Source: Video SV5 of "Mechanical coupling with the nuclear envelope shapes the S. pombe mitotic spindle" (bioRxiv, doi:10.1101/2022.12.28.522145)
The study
The authors use laser ablation in live mitotic Schizosaccharomyces pombe, which divides inside an intact nuclear envelope, to test whether and how the spindle and the envelope act on each other mechanically.

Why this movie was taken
It is an example of ablating the nuclear envelope, away from the spindle, in a cell treated with cerulenin, a fatty acid synthesis inhibitor used to raise envelope tension. Strain MWE48 expresses GFP-Atb2 (tubulin, marks the spindle) and GFP-NLS (imported into the nucleus, marks nucleoplasm). Both are GFP in one channel and are told apart by location. Spinning disk confocal, single panel, displayed with dark signal on a light background. Frames about 280 ms apart; printed clock in seconds, from -5 s to 14 s, with 0 presumably the ablation. The arrowhead probably marks the ablation site (not stated). Scale bar probably 2 µm, as in the matching figure.

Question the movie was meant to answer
What, if anything, happens to the spindle and to the nuclear GFP-NLS signal after the nuclear envelope is ablated, and when?

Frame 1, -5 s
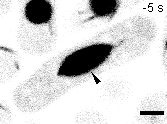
This fission yeast cell is in closed mitosis, with its envelope still sealed and its nucleus drawn out along the cell's long axis, probably by a spindle elongating in anaphase B. In such spindles, bundled antiparallel microtubules slide apart and push the spindle pole bodies, which sit in the envelope, outward. The envelope must deform and gain area to keep up, and cerulenin, by limiting fatty acid supply for new membrane, should raise its tension.

The nucleus is about 5 µm long if the bar is 2 µm, and it tapers to a point at each end, as expected if the poles press on a taut membrane, whereas the neighbours' nuclei are round, with cytoplasmic microtubules beside them as in interphase. GFP-NLS is strongly concentrated inside and the cytoplasm is faint, so import and the permeability barrier are working. A thin GFP-Atb2 fibre leaving one tip is probably an astral microtubule. The spindle itself cannot be seen because the nucleoplasmic signal is saturated at this display contrast.

The cut is probably aimed at the flank of the envelope, between the poles. A breach should let GFP-NLS escape and release tension; if that tension compresses the spindle, its length or shape could then change.

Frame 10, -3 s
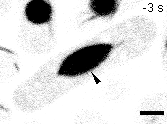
The nucleus holds its shape and contents over these two seconds, so this is the uncut baseline. It keeps the same length and both pointed tips, which suggests that the outward push from the poles and the resistance of the envelope are close to balance on this timescale. That doesn't mean the spindle has stalled: anaphase B in untreated fission yeast runs at roughly 1 µm per minute (1.2 µm per minute in PMC8205488), and cerulenin slows it strongly (PMC9018073), so at most a few hundredths of a micrometre would be gained here, too little to see.

GFP-NLS stays confined, with no leak at the flank beside the arrowhead, so the envelope is still sealed. The cytoplasm pales slightly, but so does that of a neighbouring cell, which points to photobleaching rather than a change in import. The astral GFP-Atb2 fibre persists at the same tip but is fainter, through bleaching or drift out of focus; shortening can't be excluded. Any abrupt loss of nuclear signal or change in nuclear length after 0 s would stand out against this steadiness.

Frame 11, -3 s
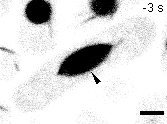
The nucleus is still sealed and mechanically steady before the cut: over this fraction of a second it keeps its length, both pointed tips and its smooth flank beside the arrowhead, and no GFP-NLS spills into the cytoplasm. The balance between pole push and envelope resistance therefore looks unchanged.

The GFP-Atb2 fibre at the one tip still reaches about as far into the cytoplasm as before, so the earlier fading was more likely bleaching or focus than shortening. It now leaves the pole at a slightly steeper angle, which could mean that an astral microtubule anchored at the spindle pole body is pivoting or bending with thermal and cytoplasmic motion. With a signal this weak, though, the tilt is close to the frame-to-frame noise and shouldn't be read as a force on the spindle.

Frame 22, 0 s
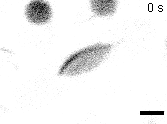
The cut probably fell in a gap that this view ends. No light reaches the camera from about -2 to 0 s, in this cell or its neighbours, so the pulse and the earliest response went unseen. The first image back is only partly exposed, which lifts the saturation and reveals the spindle: a single GFP-Atb2 bundle runs from tip to tip, bowed by about 0.6 µm along the flank opposite the marked site. This fits a spindle under compression. Blocking fatty acid synthesis makes anaphase spindles curve and buckle (PMC4813296), and cerulenin curves them too (PMC12871194). The matching curve of that flank before the gap suggests that the bow was already there.

The nucleus has lost signal of its own across the gap. In the last, similarly dimmed view before it, this nucleoplasm was stronger than that of the cropped neighbouring nucleus; now it is weaker. Either GFP-NLS escaped through a breach or the pulse bleached it inside the nucleus, and this dim view, in which the cytoplasm is invisible, can't separate the two. The spindle has not collapsed, and the nucleus keeps its length and both points. Compression relief should straighten the bow, while a leak should raise the cytoplasm.

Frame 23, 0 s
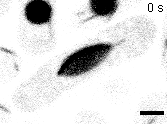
The nucleus has lost a large part of its GFP-NLS signal across the unseen interval, and the full exposure confirms that the loss is its own. Both neighbouring nuclei return to their earlier level, while the unsaturated rim of this one is down by roughly 40% and its interior, saturated before 0 s, is now mottled. A breach could release a small soluble protein this quickly, but the cell's cytoplasm has not gained: it is unchanged in the half beyond the astral fibre and slightly paler in the other. With no plume either, bleaching by the ablation pulse explains the loss at least as well as leakage, although dilution into the larger cytoplasm could hide a modest leak. The paler flank away from the spindle doesn't locate a hole, because the nucleus thins toward its edge and the spindle adds its own signal on the other side.

The spindle has not visibly responded. Its GFP-Atb2 bundle remains bowed by about 0.6 µm along the opposite flank, the poles are about 5.2 µm apart, and the astral fibre persists. Any tension released so far has neither straightened nor shortened it measurably. Continued loss here with rising cytoplasmic signal would favour leakage over bleaching.

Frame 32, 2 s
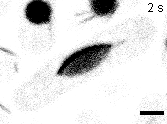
The nucleus shows no clear further leak over these two seconds. Its nucleoplasm pales by about 12%, but the unsaturated rims of both neighbouring nuclei pale by 8 to 9% over the same time, so imaging bleaching explains most or all of this fading. The cytoplasm doesn't brighten in either half of the cell and fades as a neighbour's does, and no plume leaves the marked flank. The loss that set this nucleus apart therefore happened before or at 0 s, and since then the envelope has behaved as a barrier that is either still nearly sealed or breached too narrowly to drain it at a visible rate.

The spindle keeps its bow, still about 0.6 µm deep, and its poles stay about 5.2 µm apart; the nucleus keeps its pointed outline. If the envelope is what compresses the bundle, its tension has not yet dropped enough to let the bundle unbend. So whatever happened at the cut neither collapsed the nucleus nor unloaded the spindle.

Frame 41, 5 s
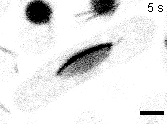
The envelope begins to leak visibly and the spindle begins to straighten, its first mechanical response. A dimming at about 2 to 3 s is shared by the neighbours and is probably a slight focus change. From about 3 s, though, the nucleoplasm loses roughly another 9% while both neighbouring nuclei hold steady, so GFP-NLS is now slowly leaving the nucleus. Just before 5 s the loss steepens, and a haze appears in the cytoplasm beside the marked flank, strongest toward the pole without the visible astral fibre. That haze makes leakage, not bleaching, the cause of this step.

Within the same half second the GFP-Atb2 bundle, which had kept a bow of about 0.6 µm, loses roughly a quarter of it and is still clearly bowed. The poles move about 0.1 µm apart, about what unbending a bundle of fixed length would add, so no rapid sliding is needed. The breach probably widened or reopened, dropping envelope tension and letting an elastically bent spindle start to relax. A tilt of the spindle out of the focal plane could mimic flattening, but would not explain the coincident loss of GFP-NLS.

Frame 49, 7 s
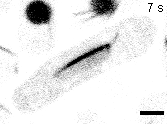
The envelope has clearly opened, and the spindle unbends as the nucleus empties. Between about 5 and 6 s the GFP-Atb2 bundle loses about half of its remaining bow, from roughly 0.45 to 0.2 µm deep, and it stays slightly arced to 7 s. GFP-NLS falls steeply over the same second while the neighbouring nuclei hold steady. The released protein enters the cell unevenly: the cytoplasm around the pole without the visible astral fibre rises by about half by 7 s, whereas the half beyond the other pole rises later and much less. So the exit probably lies on the marked flank or toward that first pole, with the nucleus itself slowing spread to the other end.

The shared timing supports a breach that releases envelope tension and lets a compressed, elastic bundle recoil. The pole without the fibre moves outward by about 0.2 µm and the other slightly inward, so the poles gain at most about 0.1 µm. The outward-moving pole also fades, so some tilt out of focus could exaggerate the flattening.

The astral fibre at the other pole swings by about 25 degrees, the same way as the adjoining spindle end, probably because the spindle pole body rotates as the bundle unbends. The spindle remains intact despite losing its nuclear enclosure.

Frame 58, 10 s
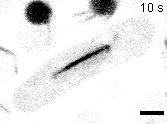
The spindle finishes relaxing while the leaking nucleus approaches equilibrium with the cytoplasm. The slight arc left in the GFP-Atb2 bundle at 7 s, about 0.2 µm deep, shrinks to about 0.15 µm by 8 s, and the bundle then stays almost straight to 10 s. A fast unbending followed by a small, slower remainder suits an elastic bundle relaxing against viscous drag or a gradually slackening envelope.

The poles are now about 5.4 µm apart, roughly 0.2 µm more than while the bundle was fully bowed. The length measured along the bundle has barely changed, so straightening alone accounts for most of the gain; neither rapid sliding nor spindle collapse follows the breach.

GFP-NLS loss is now slow, as expected when the concentration difference driving diffusion shrinks. The cytoplasm also evens out: the half that filled first passes its peak and pales, while the other half holds its level, as expected if the released protein is spreading past the nucleus. A faint excess persists beside the spindle, perhaps from continuing import or binding to nuclear contents. The astral fibre keeps its steep angle and dims only slightly, within what bleaching or focus would give.

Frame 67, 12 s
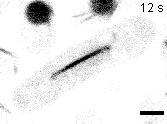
The spindle has settled into a new mechanical state, with no further recoil. Its GFP-Atb2 bundle stays nearly straight, keeping only a very shallow arc of just over 0.1 µm, and the poles stay about 5.4 µm apart. The pole that had been faint is now somewhat clearer, yet the bundle looks no more bent, which weakens the idea that tilt out of focus produced the straightening. Both spindle ends shift slightly, by 0.1 to 0.2 µm, toward that pole's end of the cell, although the cell outline and the neighbours stay still. So the bundle seems to slide as a whole, perhaps because its poles are now held less firmly, though the clearer pole exaggerates the shift.

The nucleus shows no sign of refilling. A weak but distinct GFP-NLS excess remains on the spindle's formerly concave side, while the two halves of the cytoplasm are now almost equally strong. Import is not outpacing leakage and the envelope has probably not resealed. Without a membrane marker, resealing can't be seen directly.

The astral fibre stays in view and turns a few degrees steeper, with no clear effect on the spindle.

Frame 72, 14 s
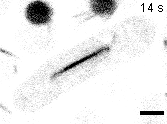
The spindle holds its relaxed state to the end of the recording. Its GFP-Atb2 bundle stays almost straight, and pole separation is unchanged at about 5.4 µm. Small bends near the poles come and go between frames, so they don't suggest a new force. The bundle is densest in its middle and paler toward both poles, as expected if antiparallel microtubules still overlap in a midzone, although uneven focus could contribute.

The nucleus does not refill: the weak GFP-NLS excess beside the spindle thins further, through continued leakage, bleaching or both.

Over the whole movie, nuclear signal drops once across the unseen interval ending at 0 s, perhaps largely by bleaching, then leaks slowly from about 3 s and steeply at about 5 to 6 s. The spindle unbends with that last step, without collapsing, and its poles gain about the 0.2 µm that straightening would add. That timing supports an envelope under tension bending the spindle by compression, though one cell without a membrane marker cannot establish it. Fourteen seconds is also too short to judge whether elongation continues.

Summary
Fission yeast divides inside a closed nucleus, where the spindle pushes its poles against the envelope. Before the cut, this cerulenin-treated nucleus retained its GFP-NLS and was pointed at both ends. From about -2 to 0 s no image was recorded, and the ablation probably fell in that gap. Afterwards the nucleus was markedly paler, its cytoplasm had not gained, and a GFP-Atb2 bundle lay bowed by about 0.6 µm along the flank opposite the marked site, its poles about 5.2 µm apart (if the bar is 2 µm). To 2 s the nucleus faded no faster than bleaching explains. A slow leak followed from about 3 s. At about 5 to 6 s GFP-NLS fell steeply, haze spread from the marked flank into one half of the cytoplasm first, and the bundle unbent. It was almost straight by 8 s and stayed so to 14 s without nuclear refilling.

The poles gained 0.2 to 0.3 µm. Length along the bundle changed by less than 0.1 µm, so straightening explains most of the gain and no fast sliding is needed. The spindle probably behaved as an elastic strut under load, released when the envelope opened.

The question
After ablation, the nucleus loses GFP-NLS and the spindle straightens without breaking or collapsing. The movie answers what happens clearly: compare 2 s (bowed) with 10 and 14 s (straight, nearly equilibrated). It answers when only partly: the main leak and the unbending start within about half a second of each other just before 5 s, but the cut itself and the first response are unseen, and the early loss could be pulse bleaching. It answers why only partly: envelope tension compressing the spindle fits, and in other movies of the study cutting the spindle itself lets the poles approach, as an inward load predicts. One cell, with no membrane marker, no untreated cell and no mock cut, cannot show it.

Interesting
1. The spindle waits about 5 s after the presumed cut and moves only when the major leak begins. The envelope may have been weakened or pierced narrowly first and torn open later under tension. I am confident of the delay, less of the cause. Imaging a membrane marker with GFP-NLS, and varying the ablation dose, would test it.

2. The poles move unequally: by 14 s the one without the visible astral fibre has shifted outward by roughly 0.5 µm, while the other has moved inward by 0.3 to 0.4 µm, its fibre swinging by about 50 degrees. Part of this is the whole spindle sliding after it straightened, while the cell outline stayed still. Uneven membrane slack, flow toward the half that filled first or an astral push might cause it. Confidence is moderate for the direction and low for the cause, since the pole ends fade. Tracking a pole marker in three dimensions and severing the astral fibre would test it.

3. A faint GFP-NLS excess lingers on the spindle's formerly concave side. It could be bound to nuclear contents, or held by remaining envelope and import. I am fairly sure it is there, unsure why. Chromatin and nucleolar markers, photobleaching recovery and an import block would separate these.

